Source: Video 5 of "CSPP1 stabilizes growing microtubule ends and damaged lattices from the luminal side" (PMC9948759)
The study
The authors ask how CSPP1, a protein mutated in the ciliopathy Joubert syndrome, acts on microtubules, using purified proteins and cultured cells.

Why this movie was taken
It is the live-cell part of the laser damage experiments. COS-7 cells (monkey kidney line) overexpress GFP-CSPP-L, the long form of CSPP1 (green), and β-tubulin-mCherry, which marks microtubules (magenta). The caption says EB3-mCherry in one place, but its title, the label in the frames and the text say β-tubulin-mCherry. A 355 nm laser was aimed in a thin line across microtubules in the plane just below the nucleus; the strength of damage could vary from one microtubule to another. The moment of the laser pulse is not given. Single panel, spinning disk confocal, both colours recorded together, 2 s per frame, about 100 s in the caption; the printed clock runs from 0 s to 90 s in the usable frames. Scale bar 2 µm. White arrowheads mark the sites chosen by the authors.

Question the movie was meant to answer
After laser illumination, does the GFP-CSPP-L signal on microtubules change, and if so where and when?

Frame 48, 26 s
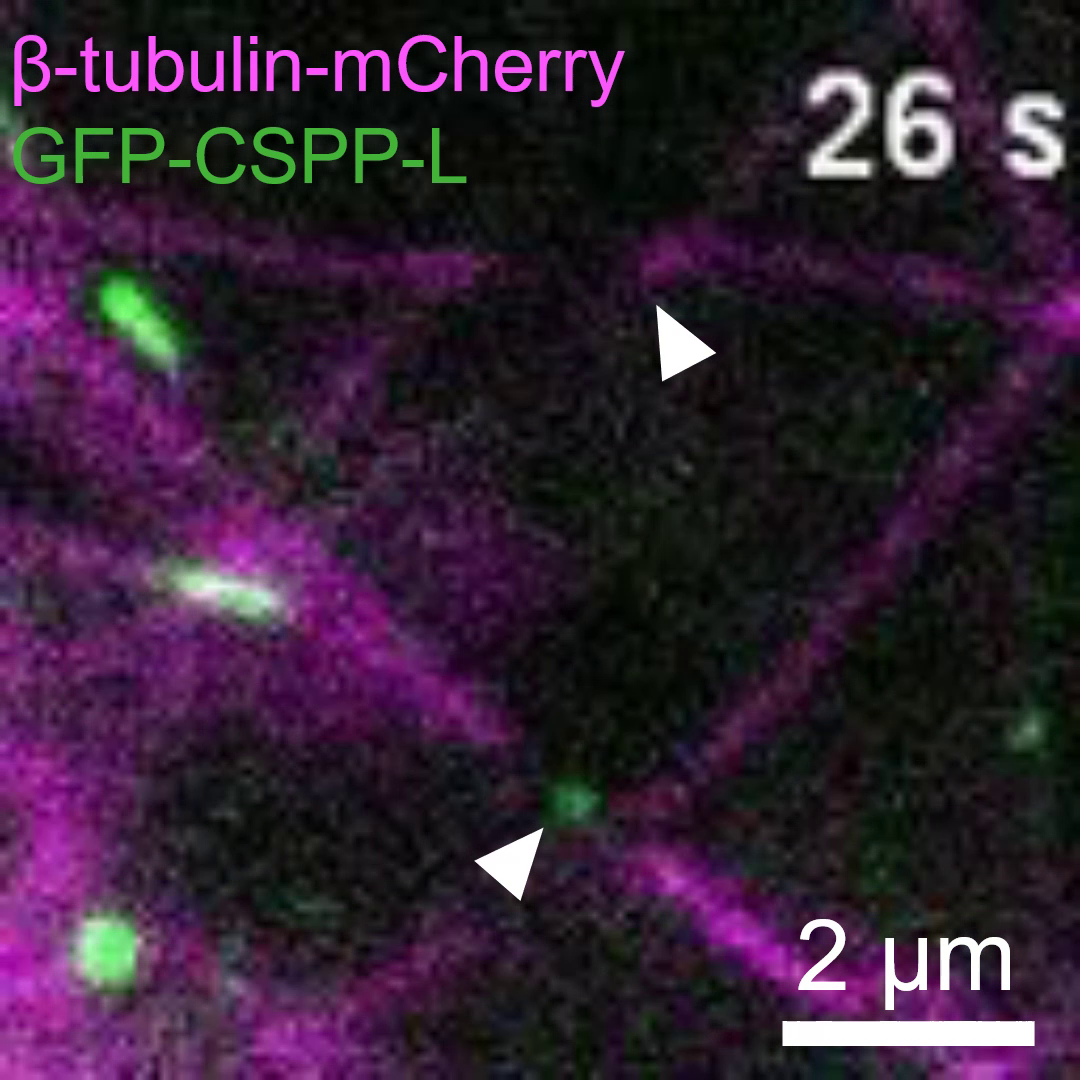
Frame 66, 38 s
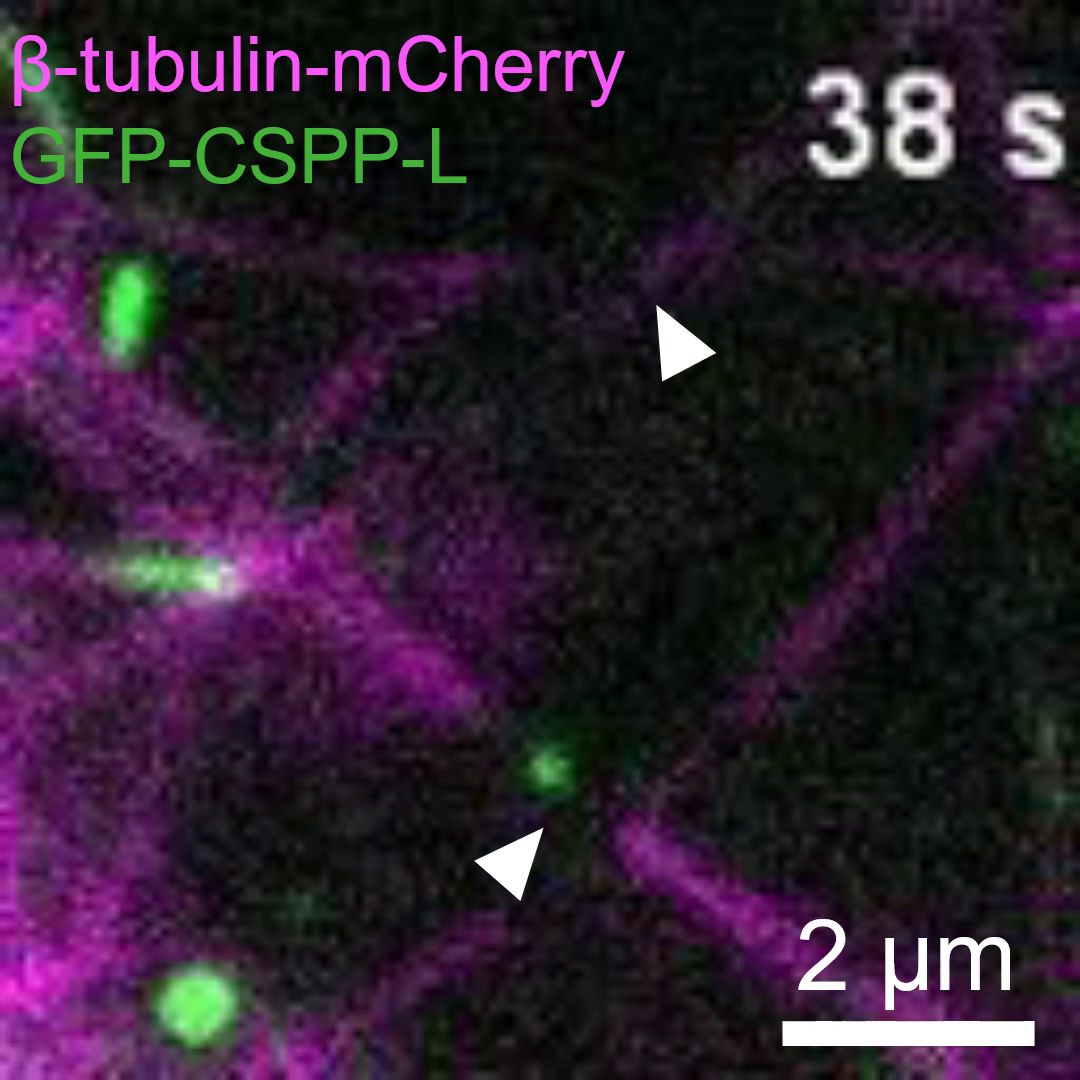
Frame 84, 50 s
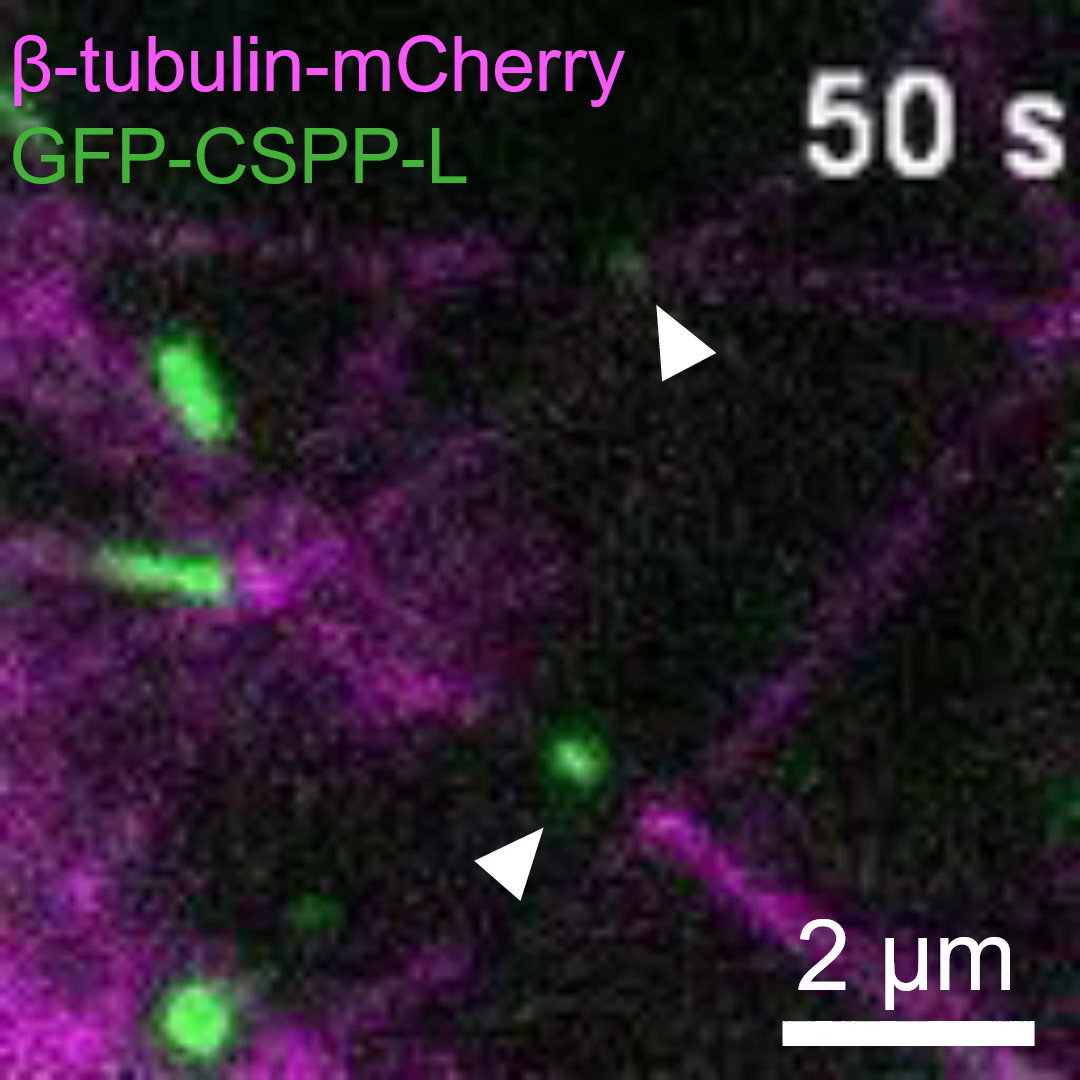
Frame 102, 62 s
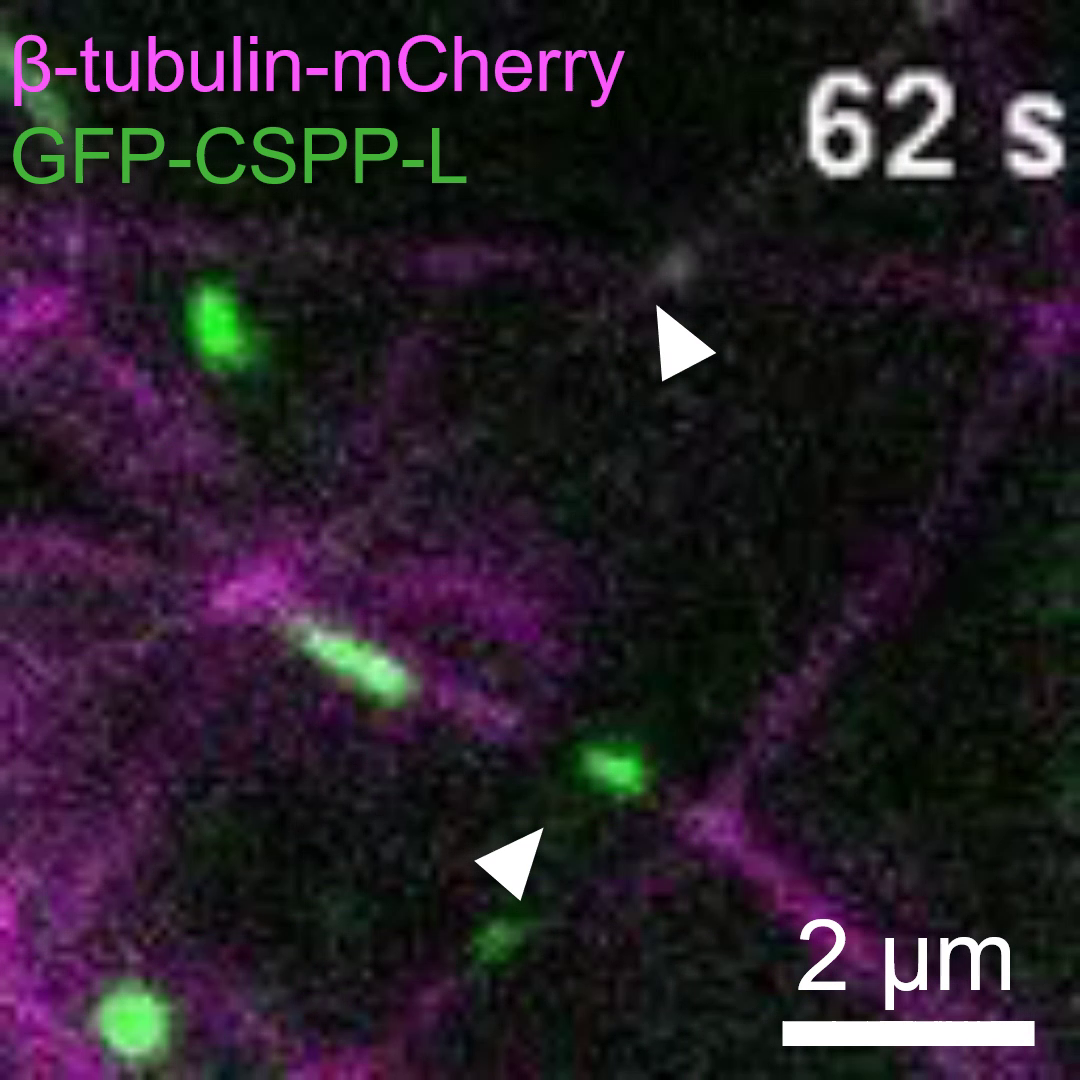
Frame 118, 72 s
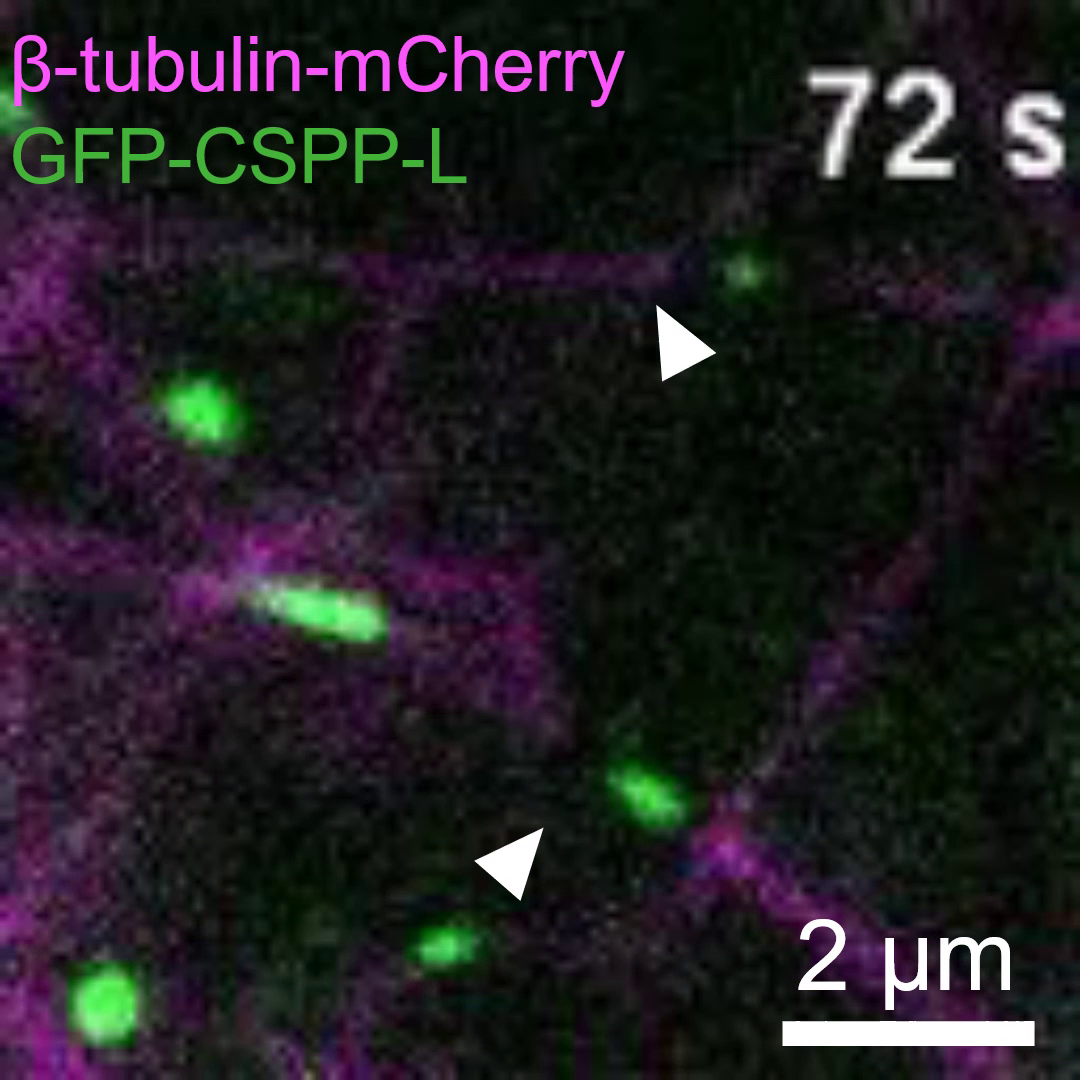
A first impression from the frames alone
One presumed pulse is followed by CSPP-L arrival at three widely spaced times. Frames show CSPP-L appearing at about 18-20 s, 48-50 s and 62 s, although tubulin signal is lost on all three tracks together at 8-10 s. Established: the background says damage may vary between microtubules. Inference: freshly exposed lattice may not be enough, and each wall may have to open, fray or stall before CSPP-L can enter or nucleate a cluster. A slow, random nucleation step would also give scattered delays and then fast growth. The third delay is the least secure, because its fast rise could be entry into focus.

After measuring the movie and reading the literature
Repair-protein arrival times vary after one laser cut
In one cell, two microtubules damaged in the same 2 s interval gained visible CSPP1 about 8-12 s and 40 s later, a third track gained a bright spot at 52 s that may only have moved into view, and two bleached tracks gained none; the paper already gives the delay as 21 ± 13 s over 83 events.

The question was whether microtubules damaged by one laser line acquire CSPP-L together, and whether scatter tells us how it gets in. Three tests that the mechanism needs could not be run: dose per track, z-stacks, and the 83 individual delays. The cause is therefore untested.

The observation holds, in one cell. The file has 46 real exposures at 2 s with no missing clock value. Between 8 and 10 s tubulin drops on five tracks, the third one by only about 45%. Green spots exceed empty-window noise at 18-22 s (lower), 48-50 s (upper) and 62 s (third): delays near 8-12, 40 and 52 s. Lower precedes upper at every threshold tried. The two other bleached tracks never gain a spot, in a test that finds the lower and third spots easily. So 3 of 5 recruit, and 2 are secure local arrivals.

The third is the weak one. Its peak climbs from 12 to 102 within 4 s, against more than 30 s for the lower spot, and its track shifts then. A weak blob 6 s earlier and the lack of a whole-field jump leave arrival possible; I favour movement into view slightly.

The source paper holds most of this. It reports 21 ± 13 s over 83 events, and Fig. 5 K-L shows this cell with both arrowed sites as kymographs of unequal onset. With the two secure sites the movie is ordinary: about 17% for one delay of 40 s or more. Counting the third, two such delays in three have only about a 2% chance, which goes against my earlier reading that nothing is unusual.

Unequal damage plus slow cooperative binding is the likeliest cause: the authors note variable beam strength and stepwise binding. Against a simple dose rule, the two deeply bleached diagonals recruited nothing, and upper lost more tubulin than lower yet was slower. A regrowing or stalled tip remains possible at the upper site.

One small inference is left. The published SD/mean of 0.62 is too narrow for one exponential step if the window was 80 s or more, so a lag or several steps fits better. It rests on a summary and an assumed window. Searches found laser repair and lumen-entry work but no arrival distribution beyond the source paper. Low score: real, mostly published, cause undetermined.

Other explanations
1. Entry into focus or sideways movement. Third site about 55%: peak 12 to 102 in 4 s, the track shifts between 60 and 66 s, and counting it makes the movie unusual (2%). Against: other green structures do not jump together, and a weak blob precedes it by 6 s. Lower and upper about 10%: gradual rise in or beside the bleached gap. No z-stack, so untested.
2. Loading at a stalled or regrowing tip rather than a wall hole. Upper about 25%: tubulin refills part of the gap while the spot moves right after about 62 s. Against: the spot appears before the refill, and the authors class site 2 as damaged, not severed. CSPP1 binds ends during growth perturbation.
3. Spontaneous accumulation. About 5% lower and upper, 15% third: rods appear without laser in Video 2, but these spots lie in or near bleached segments. I did not measure a spontaneous rate.
4. Detection threshold. Upper onset moves from 48-50 s to 64 s at 15 sd, so delays carry some seconds of uncertainty, but the lower-upper gap never falls below 28 s.
5. Noise, repeated frames, bleaching or display scaling as the cause: rejected.

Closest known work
Nearest: PMC9948759 (source, opened): same phenomenon and cell, delay mean and SD, kymographs of both arrowed sites. Left as new: only the within-pulse comparison in one cell, the non-recruiting tracks, and the inference from SD/mean.
PMC11492122 (opened): commentary saying CSPP1 enrichment at microtubule ends rises after laser ablation (Wang et al. 2024); no arrival times in the passages read. Wang et al., PMC11285173, could not be opened.
PMC7280784 (opened): in vitro laser damage has graded outcomes, and CLASP promotes repair; different protein.
PMC12170345 (opened): CSPP1 binds ends during growth perturbation; no laser delays in the passages read.
PMC10918088 (opened): damage sites let HDAC6 into the lumen; different protein.
PMC5067677 (abstract only): acetylation starts at open ends and spreads inward.

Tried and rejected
My first report called the movie not unusual, quoting only the 24% chance of at least one long delay among three. With both long delays counted the chance is about 2%, so that statement is withdrawn unless the third spot is dropped.
Repeated or skipped frames as false timing: rejected. First peak search clipped the upper spot with a bad window; replaced by tracking. Third track not hit: rejected by the step at 8-10 s, though an outer box was unclear. Whole-field focus jump: not seen. Single exponential step: poor fit to the published summary. Upper kymograph to tell sliding from end regrowth: inconclusive, arrowhead blocks part. Tracker loses the third spot at 90 s although the supplied frame still shows it. Spots on the two diagonals: looked for and not found.

